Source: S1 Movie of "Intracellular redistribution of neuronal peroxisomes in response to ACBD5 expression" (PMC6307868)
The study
The authors culture primary hippocampal neurons from embryonic (E18) C57BL/6J mice, transfect them with fluorescent organelle markers, with or without ACBD5, and use live and fixed confocal imaging to study where peroxisomes are and how they move. ACBD5 is known to link peroxisomes to the endoplasmic reticulum.

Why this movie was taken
It is part of the basic description of neurons expressing only the markers; the caption mentions no ACBD5 plasmid. It is an overview of one living neuron at DIV10, with its soma and neurites. Peroxisomes are marked by EGFP-SKL (green) and mitochondria by mPlum-Mito (red; colours inferred from the markers and the paper's figure); overlap looks yellow. Single panel. The methods describe confocal z-stacks of about 4-6 µm taken every 4-5 s at 37 °C; the printed clock (min:s) runs from 00:00 to 04:56 over 75 frames, about 4 s apart. Scale bar 10 µm.

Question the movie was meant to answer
How do peroxisomes and mitochondria behave over about 5 min in a neuron, and do the two organelles differ in their movement?

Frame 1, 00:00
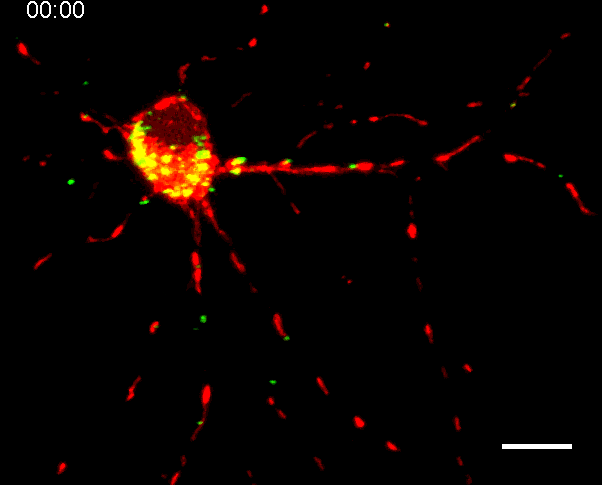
This hippocampal neuron must supply organelles to long, branching neurites from a soma where most of its machinery is made. EGFP-SKL carries a peroxisomal targeting signal and is imported into the peroxisome matrix, while mPlum-Mito marks mitochondria. In neurons generally, kinesins and dynein haul mitochondria along microtubules, and many mitochondria stay docked where ATP and calcium buffering are needed. Peroxisomes, which handle very-long-chain fatty acids and ether lipid synthesis, also use microtubules but are tethered to the ER through ACBD5. With no added ACBD5 mentioned, this cell should show baseline behaviour, and the test is whether the two organelles differ in mobility.

At the start, the peroxisomes are concentrated in the soma, crowded to one side of and beneath the nucleus, which stands out as a largely organelle-free area. Mitochondria pack the same cytoplasm, so the heavy overlap there may reflect crowding through the depth of the stack and does not establish contact. Mitochondria also extend nearly continuously along the thickest process, probably a major dendrite, and sit as separated rods in thinner neurites. Only scattered single peroxisomes lie out there, some beside mitochondria. The isolated organelles trace neurites whose cytoplasm is unlabelled. Which of these organelles are moving, a single time point cannot say.

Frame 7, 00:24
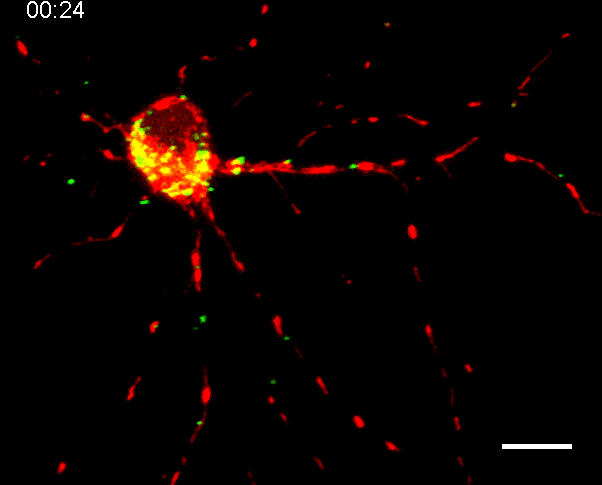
The neuron is moving a subset of its mitochondria while its peroxisomes stay parked. Thin, dim mitochondria change position within seconds in the narrow neurites: several appear at new sites along the slanting neurite below the soma, and one threads around the bend beyond the thick process. At this sampling I cannot follow each one securely enough to give its direction or speed, but shifts of microns over a few frames fit motor-driven runs on microtubules better than diffusion. The large, bright mitochondria beside their paths hardly move, consistent with docking.

In the arching neurite above the thick process, the thread linking two mitochondria disappears early and leaves a gap. Fission is possible, but a slender mitochondrion may simply have moved away.

The scattered peroxisomes, both isolated ones and those beside mitochondria, keep their places apart from slight jitter. ER tethering could hold them, though a lack of engaged motors would look the same, and 24 s is too short to exclude rare runs.

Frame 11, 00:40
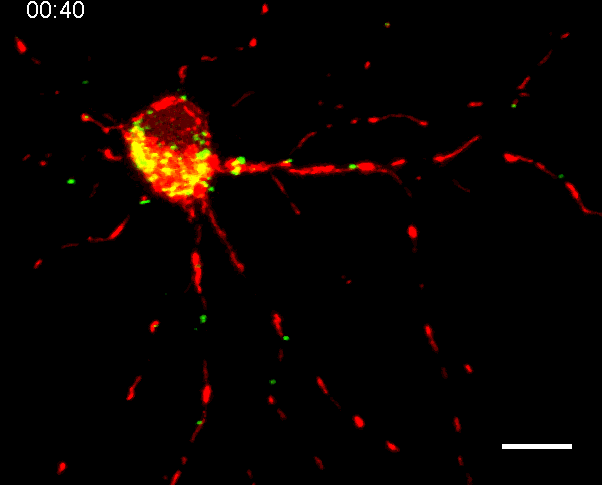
The neuron sends a small mitochondrion outward along the slanting neurite below the soma. It hardly shifts until about 00:32, then covers roughly 4 µm in about 8 s and reaches the large parked mitochondrion further out. That is near 0.5 µm/s, in the range measured for kinesin-driven transport elsewhere, and the pause before it suggests intermittent motor engagement. By 00:40 it can no longer be told apart from its larger neighbour. It may have stopped alongside, fused or moved past, and a dim mitochondrion just beyond does not settle which.

In the arching neurite the lost link returns by about 00:36, weakening the case for lasting fission. A slender mitochondrion sliding or extending back into the gap is more likely, although refusion is possible.

The outlying peroxisomes still hold position. One in the far neurite loses its mitochondrial overlap without moving, so the two were probably not being carried together.

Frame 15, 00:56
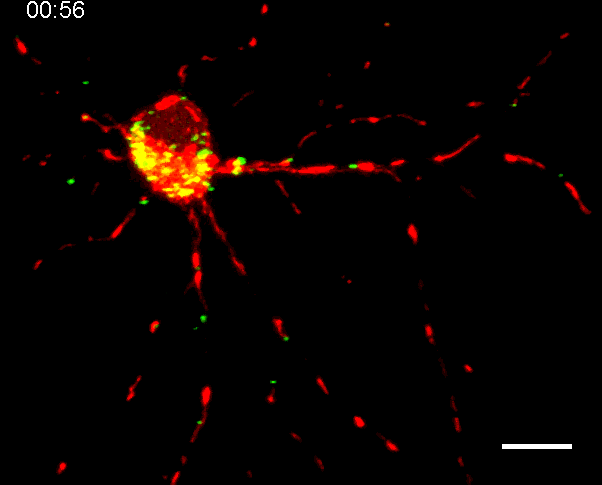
The neuron keeps shuttling slender mitochondria past docked ones, and its outlying peroxisomes stay put. In the neurite running straight down from the soma, thin mitochondrial strands fill the stretch next to the cell body by about 00:48. The two parked mitochondria there look more distinct by 00:56, and a fine tail extends toward a stationary peroxisome. Fission could separate them, but a slender mitochondrion leaving their side would look the same.

Further out, a thin mitochondrion just before the next large parked one is gone by 00:56, while the strand beyond that one has become more continuous. Outward passage is likely, though merging is possible. In the next neurite, a dim mitochondrion appears about 4 µm further out, probably motor-driven if it is the same one.

In the far neurite, mitochondria on either side of a peroxisome rearrange their ends, yet the peroxisome holds position. Both organelles share that narrow cytoplasm, so general flow or stage drift cannot explain the difference, whereas tethering or idle motors could.

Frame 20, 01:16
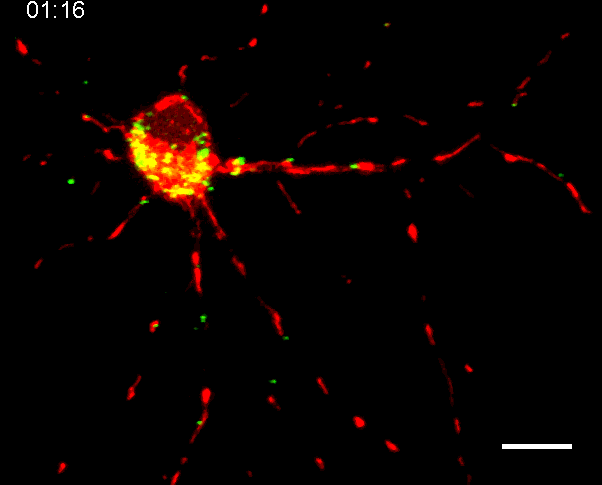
The neuron sends another slender mitochondrion outward along the slanting neurite below the soma. Until about 01:04 mitochondria form a nearly continuous chain near the cell body. A dim strand then emerges beyond the first parked mitochondrion and reaches the next one by 01:16, leaving a gap behind. Its leading end covers about 6 µm in 12 s, or 0.5 µm/s, repeating the earlier run's pace and direction. A motor is likely, but outward travel does not single out kinesin, because vertebrate dendrites hold microtubules of both polarities [PMC12718633] and this neurite is unidentified. The parked mitochondrion it passes stays put, so motor engagement seems to be set organelle by organelle. Whether the strand fuses at its new neighbour or merely overlaps it is unresolved.

Traffic also runs inward. In the distal part of the neurite that curves off the end of the thick process, one small mitochondrion probably moves about 2.5 µm toward the soma between 00:56 and 01:00, while another closes on the same parked mitochondrion from the soma side at a similar pace.

In the arching neurite the linking thread disappears again, which favours a mobile mitochondrion over repeated fission and fusion. In the far neurite, a thin strand now spans the gap beside a lone peroxisome, which does not move. Mitochondrial traffic therefore passes close by without carrying the peroxisome along, consistent with tethering or inactive motors on peroxisomes.

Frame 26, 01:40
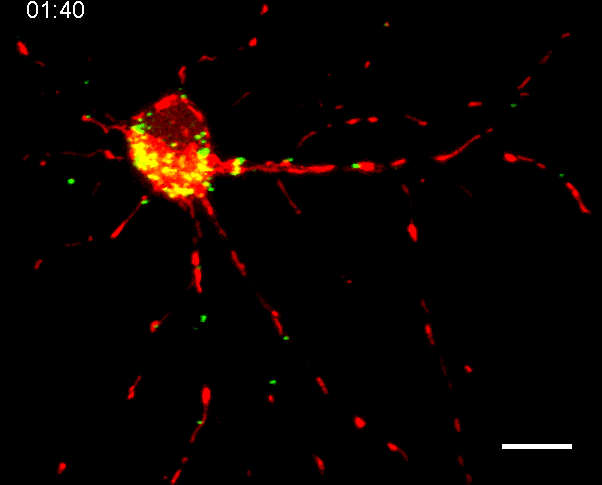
The neuron draws a small mitochondrion inward past a peroxisome in the upper branch while sending others outward elsewhere. Until 01:24 the mitochondrion overlaps the peroxisome; it then leaves toward the thick process, covering about 5 µm in 12 s (0.4 µm/s) before pausing near that process's tip by 01:40. The peroxisome does not follow, so their overlap was not shared transport.

Along the slanting neurite below the soma, a third slender mitochondrion leaves the chain near the cell body around 01:16-01:20 and covers roughly 2-3 µm in about 8 s, near 0.3 µm/s. It then slows beside the first parked mitochondrion, which looks longer and segmented by 01:40. Probably its motors disengaged or docking engaged there. Fusion cannot be distinguished from lying end to end.

Left of the soma, a mitochondrion anchored at the cell body pushes a thin tip outward by about 6 µm between 01:16 and 01:36 (0.3 µm/s), and the tip has begun to draw back by 01:40. In the thick process, the nearly continuous mitochondrial line opens a gap around 01:32, yet the peroxisome at the gap stays. The peroxisome in the far neurite also holds position as the flanking mitochondrion pulls back. Simple proximity, rather than stable coupling to mitochondria, explains these former neighbours. Something else must keep the peroxisomes in place, with ER tethering still a candidate.

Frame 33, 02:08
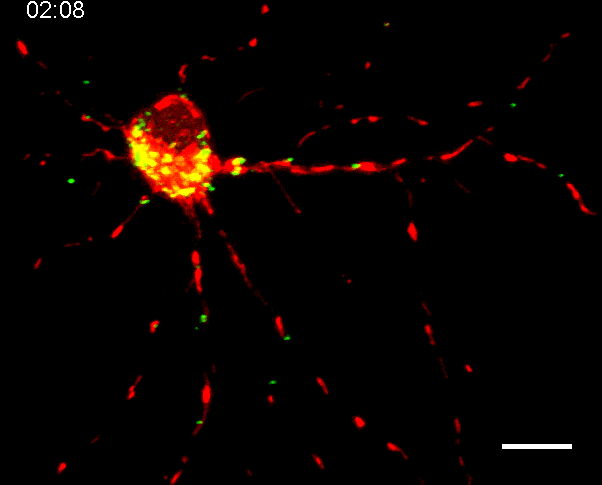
The neuron pulls mitochondria inward past peroxisomes in two neurites, and neither peroxisome moves. In the neurite straight below the soma, a thin strand reaches in from the next parked mitochondrion at 01:52, stands clear of it by 01:56, passes the parked peroxisomes around 02:04, and lies beside the larger one, on its soma side, by 02:08. Its leading end covers about 5 µm in 12 s, or 0.4 µm/s. A small piece stays behind, still about 7 µm beyond the peroxisomes at 02:08. In the upper branch, a second mitochondrion crosses the peroxisome at 02:00 on its way toward the thick process, about 6 µm in 12 s (0.5 µm/s).

In the side branch off the thick process, the mitochondrion lengthens from about 5 to 7 µm, its inner end reaching the parent process while its outer tip stays put. It also becomes thinner and dimmer, as expected if motors pull one end against an anchored tip, though a second mitochondrion entering from the parent process could look similar.

In the slanting neurite, the mitochondrial chain breaks near the soma, bridges again and reopens by 02:08, so transport there may be back-and-forth rather than purely outward. In the thick process, mitochondria separate into overlapping strands beside a peroxisome that stays put. More than two minutes without a clear peroxisome run makes low mobility more convincing, but does not identify its cause.

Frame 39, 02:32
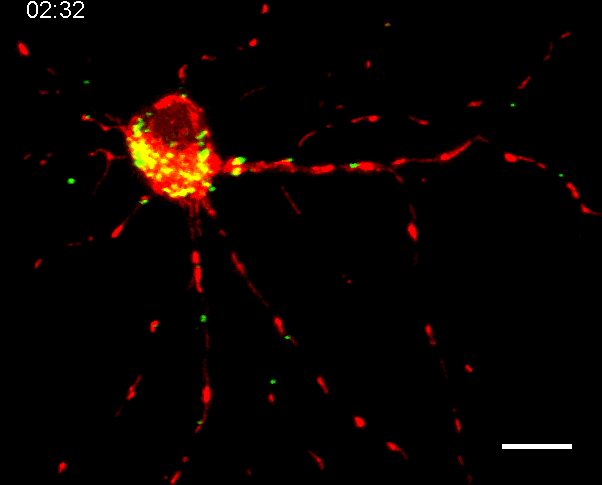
The mitochondrion in the side branch off the thick process has now given up its added length. Its inner end withdraws from the parent process from about 02:16, leaving roughly 4-5 µm with the outer tip still in place. This fits one organelle stretched from an anchored end and then recoiling or sliding back. A second mitochondrion that entered and returned remains possible, since a faint remnant briefly lingers at the branch mouth.

Along the slanting neurite, slender mitochondria repeatedly bridge and leave the gaps between parked ones. By 02:32 a dim strand reaches just past the stationary peroxisome there, probably delivered outward. In the outer thick process, mitochondria close a gap around 02:24, by sliding, stretching or fusion.

In the neurite straight below the soma, a strand now lies between the peroxisome and the next parked mitochondrion, again without dragging the peroxisome along. The outlying peroxisomes I can follow keep their sites, so the mobility difference persists past two and a half minutes.

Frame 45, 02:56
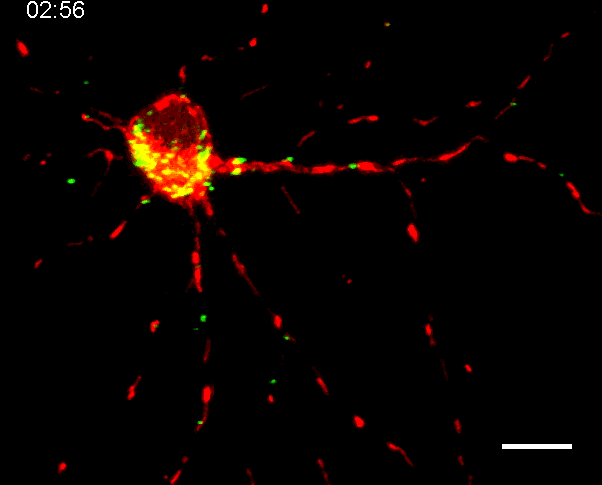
The neuron sends a slender mitochondrion right up to a peroxisome without setting that peroxisome in motion. It appears near the outer fork of the thick process at about 02:36, heads into the upper branch, and its leading end covers roughly 5 µm in 12 s (about 0.4 µm/s) before it lingers across the peroxisome, probably as its motors disengage. The approach shows how overlap can arise by arrival rather than shared transport.

In the neurite straight below the soma, mitochondria at the cell body advance from about 02:44, and by 02:52 a thin strand reaches the parked pair. In the slanting neurite, the strand between parked mitochondria shortens, leaving a gap; withdrawal or onward passage could explain this. In the arching neurite, a small mitochondrion runs outward about 3 µm and joins the next one by 02:48, through fusion or end-to-end overlap.

In the neurite that curves off the end of the thick process, a thin mitochondrion extends from the mouth by 02:40 and lies well along the gap toward the large parked one by 02:56. The side branch nearer the soma is quiet by contrast: its mitochondrion keeps its shortened length and its place, so whatever stretched or entered there has stopped. Outlying peroxisomes only jitter.

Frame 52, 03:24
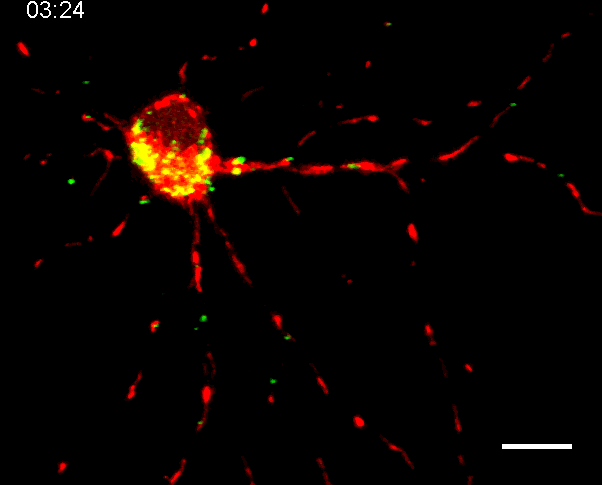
The neuron keeps redistributing slender mitochondria around anchored ones, and some reverse within seconds. In the neurite that curves off the end of the thick process, thin mitochondria stretch from its mouth almost to the large parked one until about 03:20. By 03:24 they have cleared the gap and lie compactly at the mouth, while the parked one keeps its place and shape. An inward pull of a mobile mitochondrion, its outer end giving up nearly 3 µm in 4 s, fits better than any change in the parked organelle.

In the slanting neurite, mitochondria at the cell body extend outward from about 03:12, and a beaded chain reaches the first parked mitochondrion by 03:24, refilling a depleted stretch. The outer thick process loses its mitochondrial continuity around 03:12, through sliding apart, departure or fission.

In the upper branch, the mitochondrion that had lingered at the peroxisome draws back about 3 µm from 03:08 to 03:16 and meets the mitochondrion at the outer end of the thick process. By 03:24 it has separated and returned to the peroxisome. The peroxisome stays through both the departure and the return, so meeting it neither drags it along nor holds the mitochondrion for long. The other outlying peroxisomes show no clear run either.

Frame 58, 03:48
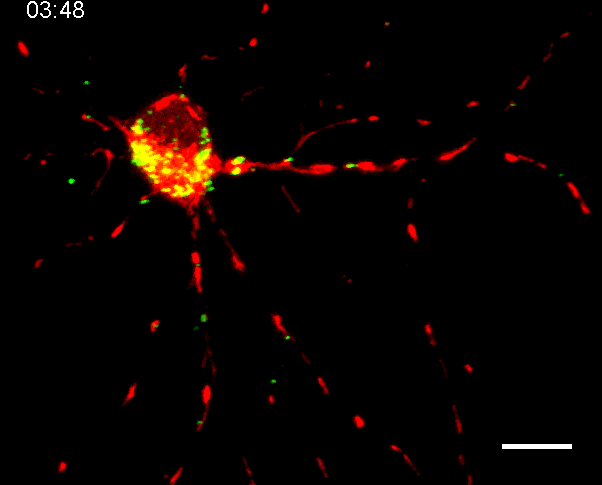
The neuron hands another mitochondrion outward along the slanting neurite below the soma. By 03:40 a small piece stands clear of the outer end of the first parked mitochondrion. By 03:44 a strand lies about 3 µm further out, against the next one, which is longer by 03:48. If these are one organelle, it moved at 0.5-1 µm/s, a plausible speed for motor transport. It was either pinched off by fission or had been lying end to end with the parked mitochondrion; the longer shape at arrival could likewise be fusion or overlap.

In the neurite that curves off the end of the thick process, a piece of the mitochondrion gathered at the mouth has moved out into the gap by 03:28, and the mouth is empty by 03:32. It then shifts back and forth by about 1 µm, still short of the parked one at 03:48, so its withdrawal to the mouth was brief and it did not clearly re-enter the parent process. In the arching neurite, mitochondria restore the bridge.

In the upper branch, the mitochondrion at the peroxisome parts in two by 03:36. The inner piece moves about 2 µm toward the thick process by 03:40 and is no longer separate by 03:44, while a small remnant stays at the peroxisome. Fission or the parting of two overlapping mitochondria would both fit. The peroxisome stays, as do the other outlying ones.

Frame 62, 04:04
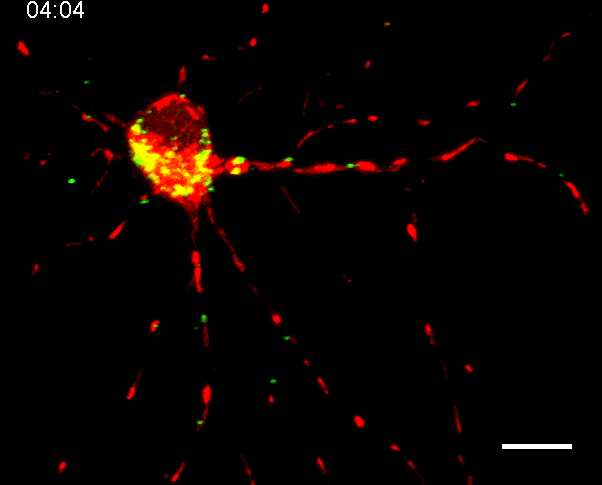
The neuron moves slender mitochondria past peroxisomes in two neurites without shifting either peroxisome. In the slanting neurite, the parked mitochondrion's tail reaches the peroxisome at 03:48. By 03:52 the tail has shortened and a separate piece lies just beyond the peroxisome, probably having slid outward. It reconnects at 03:56, is clear of the peroxisome again at 04:00, and a piece lies 2-3 µm further out by 04:04 (about 0.6 µm/s if it is the same one), so this is a continuing outward run.

By 04:00 the same parked mitochondrion has a short extension on its soma side. At 04:04 that is gone, the parked one looks compact, and a dim piece lies in the gap toward the soma. It could be moving inward at about 0.7 µm/s, but a fresh arrival from the refilled chain near the cell body is equally possible.

In the neurite straight below the soma, a thin strand draws inward by roughly 5 µm and ends beside the stationary peroxisome. If this is one organelle, its approach, near 0.3 µm/s, is inward traffic to set against the outward run. In the neurite that curves off the end of the thick process, a strand reaches the soma side of the large parked mitochondrion by 04:00 and stays against it, which fits arrival and docking.

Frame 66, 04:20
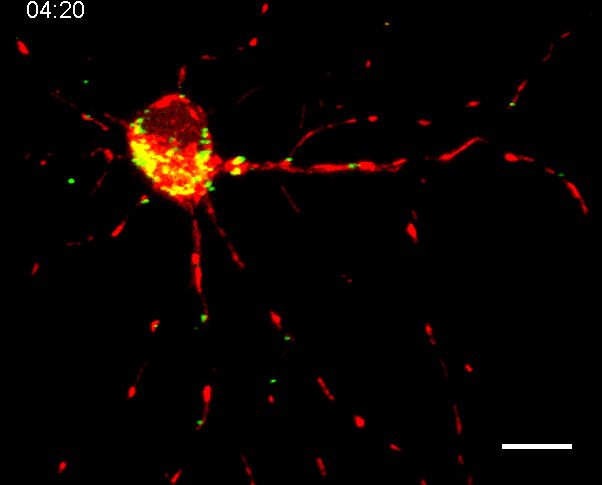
The neuron draws one mitochondrion inward past a peroxisome without dislodging it. In the neurite straight below the soma, the thin strand lay mostly beyond the peroxisome at 04:04. It straddles it by 04:12, and by 04:20 spans only the stretch between it and the parked pair. Its trailing end retreats a little over 3 µm in 16 s, roughly 0.2 µm/s, close to the earlier pace and making inward motor transport more convincing.

In the slanting neurite, the dim piece seen at 04:04 lies about 1 µm nearer the soma by 04:08, against the first parked mitochondrion, which favours the inward run. At 04:12 it is gone from there and the tail on the next parked one is longer, so it may have merged, or reversed and run outward. Further out, the small mitochondrion that passed the peroxisome reaches the soma side of the following parked one at 04:08; by 04:16 that one is longer on its far side instead. Sliding past the parked organelle would explain this, though fusion is possible.

In the upper branch, a mitochondrion leaves the thick process by 04:12 and runs outward across the peroxisome to join the one beyond it by 04:16, its trailing end advancing about 4 µm in 8 s. The peroxisome only jitters. Mitochondria thus pass both ways along these neurites, so generally blocked transport cannot explain peroxisome immobility.

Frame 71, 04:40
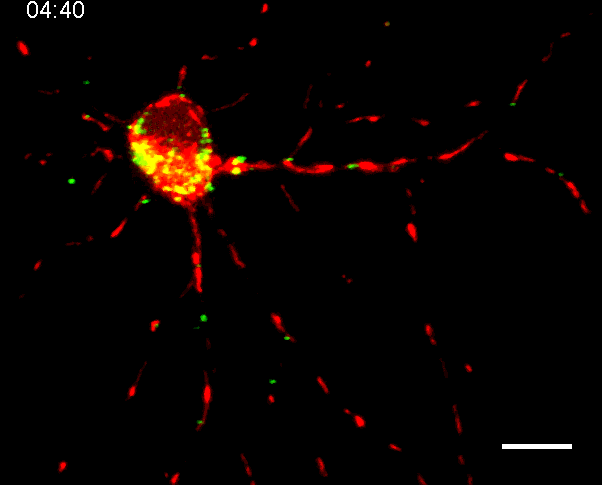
The neuron appears to steer a mitochondrion from one neurite branch into another while leaving the peroxisome behind. In the neurite straight below the soma, the strand that had been drawing inward leaves the peroxisome by about 04:24. A thin strand then emerges at the parked pair into a finer side branch, its tip advancing about 3 µm in 8 s (near 0.4 µm/s). By 04:32 it has detached from the fork, yet by 04:36 it has drawn back to it. If it is the same organelle, it ran inward to the fork, went outward and reversed again, so its motors switch direction. A second mitochondrion leaving the parked pair could look the same.

Above and right of the nucleus, a slender strand emerges from the soma at about 04:24 and meets the dim resident mitochondrion of that neurite by 04:32. By 04:40 its inner end has left the cell body, so this is outward delivery. In the slanting neurite, a piece separates from the far side of the parked mitochondrion at 04:32 and comes close to the next one by 04:40, probably the mobile mitochondrion that had met it from the soma side.

The slanting chain breaks near the soma again, and the arching neurite's bridge opens from about 04:24. Mitochondria in the thick process pull apart beside a peroxisome that keeps its place. Other outlying peroxisomes I can follow likewise show no directed run.

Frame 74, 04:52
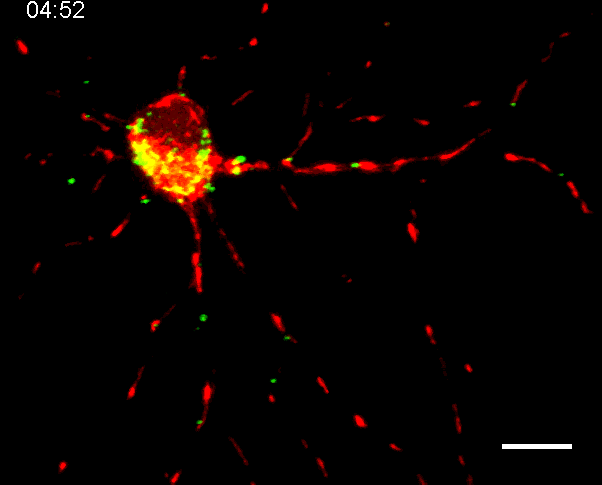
The neuron completes a mitochondrial delivery into the finer side branch at the parked pair below the soma. The strand that had drawn back by 04:36 was only pausing: it detaches from the fork between 04:44 and 04:48, then moves outward with its length roughly kept, about 0.3-0.8 µm/s, nearly reaching a parked mitochondrion with a peroxisome by 04:52. Both ends advance together, so this is transport, probably by a microtubule motor, more than stretching. Whether it is the earlier inward runner remains unsettled.

Other deliveries continue. Above and right of the nucleus, the strand that came out of the soma draws its inner end about 3 µm further outward and gathers into a compact mitochondrion brighter than the resident one it met, as fusion or close overlap would give. In the slanting neurite, the piece that was closing on the next parked mitochondrion abuts it by 04:44. Against this outward flow, a strand in a distal neurite below the soma slides roughly 2-3 µm inward. The thick process opens a gap near its base beside a peroxisome that stays.

Outlying peroxisomes still only jitter. Over nearly five minutes mitochondria are clearly the more mobile organelle here, though crowding leaves somatic peroxisomes unresolved, and the movie cannot separate ER tethering from inactive motors.

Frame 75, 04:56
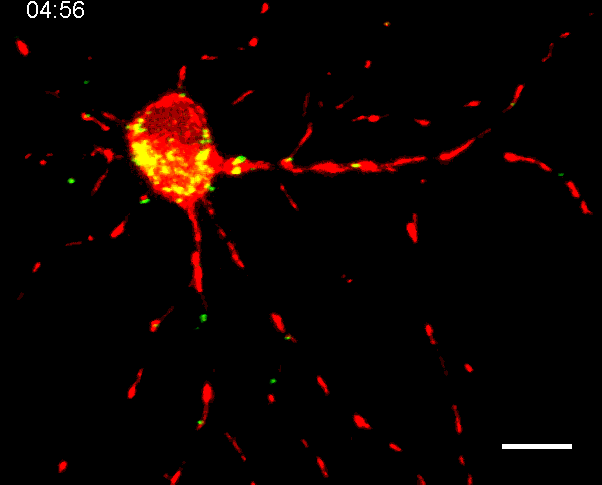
The neuron ends the movie still moving mitochondria while its outlying peroxisomes hold position. The mPlum signal rises almost everywhere within 4 s, even over the nucleus, while EGFP-SKL does not. That is too fast and uniform for new import or mitochondrial growth and probably reflects detection or display, so the extra overlap with peroxisomes is not evidence of new contacts.

Position changes are safer evidence. The strand in the distal neurite below the soma shifts both ends inward by a little under 1 µm, about 0.2 µm/s, continuing its inward run; without knowing whether this is an axon or a dendrite, direction alone does not name the motor. In the outer thick process, the mitochondria lose a thin link despite the brighter signal, by sliding apart or fission. The strand delivered into the finer side branch now rests beside the parked mitochondrion, fitting a pause or docking.

A faint tail below the parked pair points toward the stationary peroxisome, but the brightening could have revealed it. Across the movie, a mobile subset of mitochondria contrasts with peroxisomes showing no clear directed run; rare runs and somatic movement remain unexcluded.

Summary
This neuron distributes mitochondria by mixing docking with transport, while its peroxisomes stay largely in place. At 00:00 peroxisomes crowd beside and beneath the nucleus among dense mitochondria, with only scattered ones in neurites. Large, bright mitochondria keep their sites throughout, as expected of docked organelles. Slender, dim ones shuttle between them, mostly at 0.2-0.8 µm/s with pauses and reversals, in the range reported for mouse hippocampal mitochondria (0.59 ± 0.26 µm/s, PMC2515853). In the slanting neurite below the soma, mitochondria run outward at 00:32-00:40, 01:04-01:16 and 01:16-01:24; from 03:52 one passes a peroxisome and probably slides past the next parked mitochondrion to approach another by 04:40. Inward runs cross the peroxisome straight below the soma at 01:56-02:08 and 04:04-04:20, and leave or cross the one in the upper branch at 01:24-01:36 and 01:56-02:08. A strand enters a finer branch at the parked pair, draws back, then is delivered outward at 04:44-04:52; another leaves the soma above and right of the nucleus at 04:24-04:40. Links in the arching neurite and thick process repeatedly open and close; sliding, fission and fusion cannot be separated. The uniform mPlum rise at 04:56 is probably a detection or display effect.

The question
Mitochondria and peroxisomes do differ: over five minutes a subset of mitochondria makes directed runs both ways, whereas 17 outlying peroxisomes that could be followed never strayed more than about 0.5 µm. The clearest tests are the upper branch (01:24-02:08, 02:36-02:56, 04:12-04:20) and the neurite straight below the soma (01:56-02:08, 04:04-04:20), where mitochondria arrive at, leave or pass peroxisomes that stay put. Such movement would have been seen: in the paper's enlarged movie (S2), one peroxisome shifts up to about 3 µm along a mitochondrion. Neuronal peroxisomes are not immobile by nature either, since those in retinal ganglion cell dendrites are motile (PMC4749546). The answer is partial: one cell, few neurite peroxisomes, 4 s sampling and unidentified neurites. In fibroblasts, loss of ACBD5 increases peroxisome movement (PMC5294785), so ER tethering is a fair candidate, but nothing here separates it from idle motors. Nor does direction name the motor, as vertebrate dendrites hold microtubules of both polarities (PMC12718633). Somatic movement stays open.

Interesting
1. Mobile mitochondria look thinner and dimmer than parked ones. Size may influence docking, or docked mitochondria may grow by fusion. The association is fairly clear, its cause is not; brief exposure and projection could dim moving ones. Photoactivating single mitochondria and tracking them, with and without a docking factor such as syntaphilin in axons, would test this.

2. A peroxisome stays in the thick process where the arching neurite and side branch leave (00:00-04:56). Branch points might retain peroxisomes, perhaps through local ER. This is one site, so chance is likely enough. Mapping many peroxisomes against a cytoplasmic fill and an ER marker would test it.

3. Two peroxisomes below the soma stay beside parked mitochondria throughout, although other pairings dissolve. They could be true contacts or two independently anchored organelles. Persistence is clear, contact is not. Electron microscopy or a split-fluorescent contact reporter, plus releasing mitochondrial docking, would distinguish these.

